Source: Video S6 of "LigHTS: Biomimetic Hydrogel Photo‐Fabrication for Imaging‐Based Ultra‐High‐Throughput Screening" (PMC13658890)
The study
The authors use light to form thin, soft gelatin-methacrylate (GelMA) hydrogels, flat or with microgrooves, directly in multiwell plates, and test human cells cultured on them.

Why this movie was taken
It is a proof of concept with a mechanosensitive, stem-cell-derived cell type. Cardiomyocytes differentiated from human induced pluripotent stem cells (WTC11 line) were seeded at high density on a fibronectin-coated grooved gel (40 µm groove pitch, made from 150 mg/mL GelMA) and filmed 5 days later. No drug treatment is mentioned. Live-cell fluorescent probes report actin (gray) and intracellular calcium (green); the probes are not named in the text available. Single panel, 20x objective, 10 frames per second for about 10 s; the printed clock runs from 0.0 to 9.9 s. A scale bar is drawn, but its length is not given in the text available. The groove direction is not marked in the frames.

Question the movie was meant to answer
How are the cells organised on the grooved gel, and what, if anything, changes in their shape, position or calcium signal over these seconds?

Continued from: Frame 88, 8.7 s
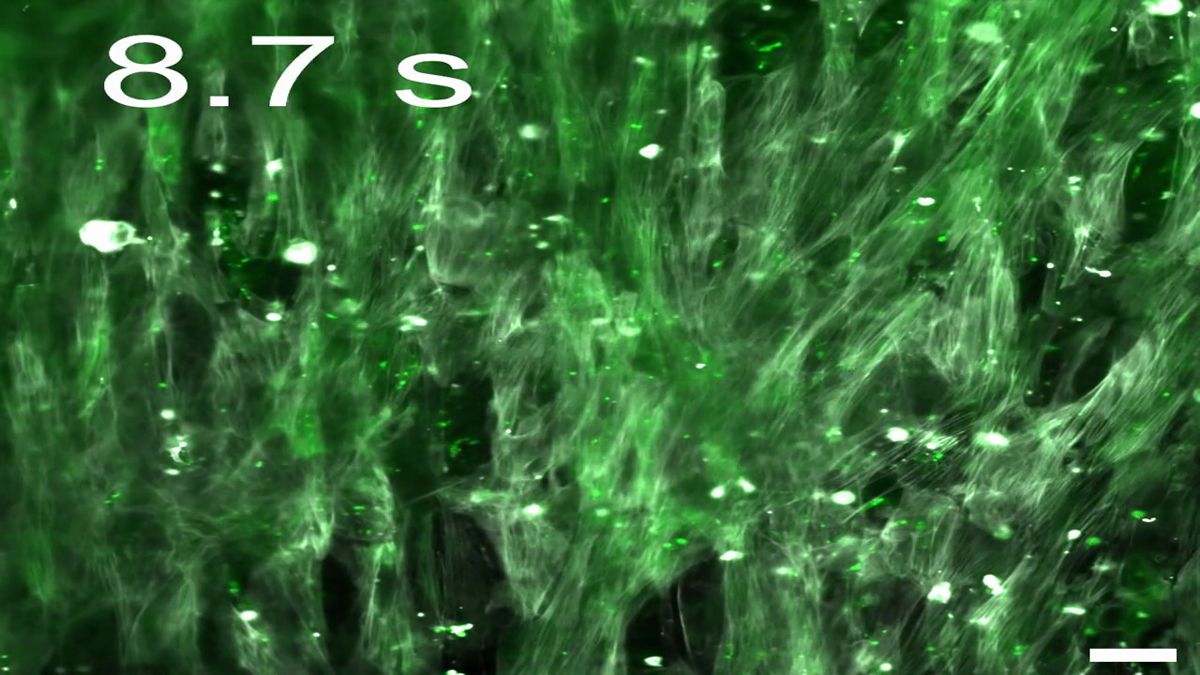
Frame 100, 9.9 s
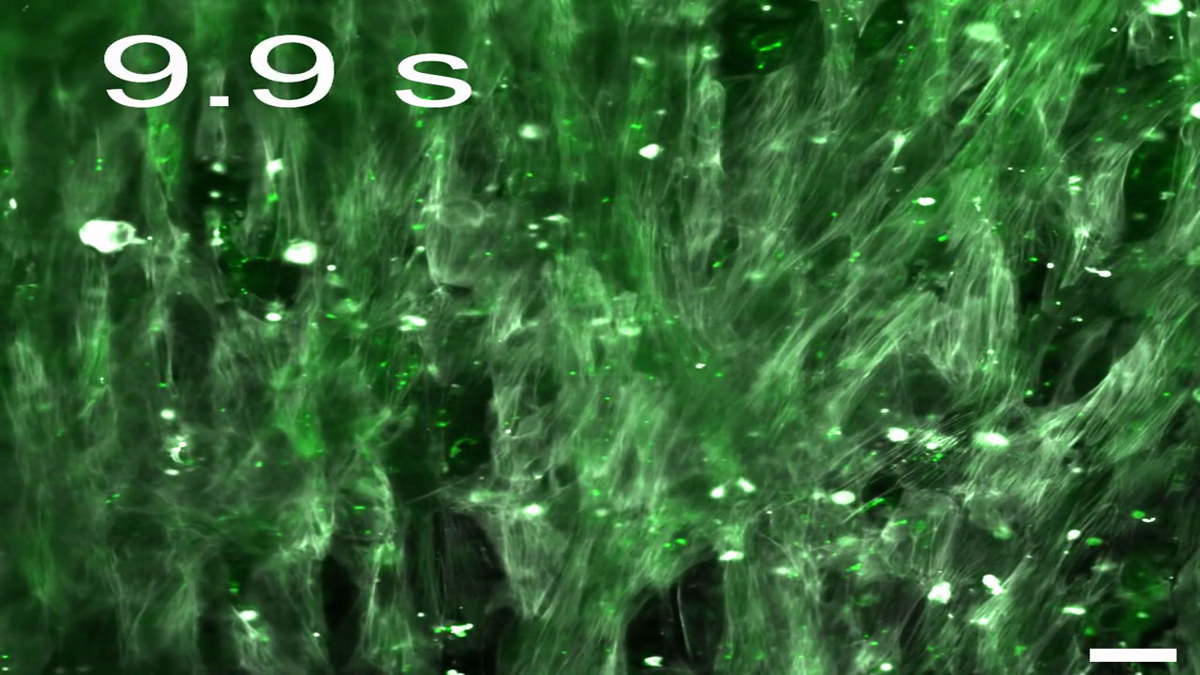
The cardiomyocytes finish recovering from their second beat and return to rest. The fan-shaped centre loses most of its remaining excess calcium signal by about 9.1 s, and the sheet then declines only gently to 9.9 s. This fast-then-slow course repeats the first beat and fits SERCA and the exchanger slowing as calcium nears its diastolic level; bleaching is small. No third upstroke appears; at the single measured interval of 4.5 s, it would be due near 12.3 s, so its absence doesn't test the rhythm. The small wedge-shaped cell stays dim, leaving its one slow event unexplained.

Actin bundles, gap margins and bright bodies, already back in place by about 8.7 s, stay at rest. Over the whole movie, the sheet keeps its partial alignment, with oblique regions, and beats twice: each calcium transient, with the same regional order, comes with a contraction that moves the same cells the same way and fully reverses. The movements are small and local, probably because neighbouring cells pull against one another and adhere to the gel, though the movie can't separate these from immature contractility.

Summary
Human iPSC-derived cardiomyocytes form a dense, partly aligned sheet, probably guided by adhesions and actin extending along the gel's ridges. The sheet beats spontaneously: an action potential usually opens L-type calcium channels, ryanodine receptors release more calcium, myosin pulls on actin, and SERCA and the sodium-calcium exchanger clear the calcium. The movie shows the calcium and the resulting movement, not the voltage or these proteins.

Calcium drifts down from 0.0 s as the tail of an earlier beat; its levels match those 1.1 to 1.2 s after the next upstroke, and bleaching is minor. Calcium rises together in many cells at 3.3 s, and the actin network begins moving in the same frame. Contraction peaks near 3.5 s and is almost fully relaxed by 4.1 s, while calcium is still clearing, last in the fan-shaped centre and the far-left aligned cells. The sheet rests until 7.8 s, when a second beat repeats this course, peaking in contraction near 8.0 s and relaxing by 8.7 s. Separately, one small wedge-shaped cell raises calcium from about 2.2 s, peaks near 3.5 s and clears it by about 5.7 s.

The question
The movie answers this largely. Organisation is clear at 0.0 s and unchanged at 9.9 s: actin bundles are partly aligned, with oblique and fanning regions. In the aligned half, actin-rich strips recur about every 0.8 scale-bar lengths, which would equal the 40 µm pitch if the bar is 50 µm, but the bar's length and the groove direction aren't given and no flat gel is shown. Calcium changes clearly, with two shared transients 4.5 s apart: compare 3.4 and 7.9 s with 6.1 and 9.9 s. Cells also contract: compare actin at 3.2, 3.5 and 4.1 s, or 7.7, 8.0 and 8.7 s. Bundles and bright bodies move by up to about one-sixteenth of the scale bar, converge on some cells and return. The pattern of movement is nearly identical in both beats, and tissue shortens on average along its local actin axis. No lasting change in position or shape remains.

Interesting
1. The same cells lead and the same regions lag in both beats, with the fan-shaped centre falling to half about 0.7 s after each upstroke, roughly 0.15 to 0.2 s after the oblique cell. Action-potential duration or calcium uptake may differ stably between cells, but the centre relaxes mechanically on about the same schedule as elsewhere, so probe saturation is a serious alternative. I'm confident of the pattern over two beats, less of its cause. Faster imaging of voltage with a lower-affinity calcium probe, over many beats, would test it.

2. The wedge-shaped cell's event lasts about 3.5 s, nearly 2 s at half height, and doesn't recur at 7.8 s. It may be a non-myocyte using IP3-receptor release, or an uncoupled myocyte. Separate control is fairly likely; identity is unknown. Longer filming, IP3-pathway inhibition and staining afterwards for troponin and connexin 43 would help.

3. Contraction is over sooner than the calcium signal, lasting about 0.53 s at half height against 0.69 s. Other iPSC-cardiomyocytes also show contraction falling earlier and more steeply than calcium [PMC5754453]. A steep dependence of force on calcium, a slow probe or elastic recoil of the gel could each explain it. Some patches shorten while others stretch, so cells probably pull against one another. Displacement tracking with gel-embedded beads, across gel stiffnesses and with a myosin inhibitor, would separate active shortening from passive pull.

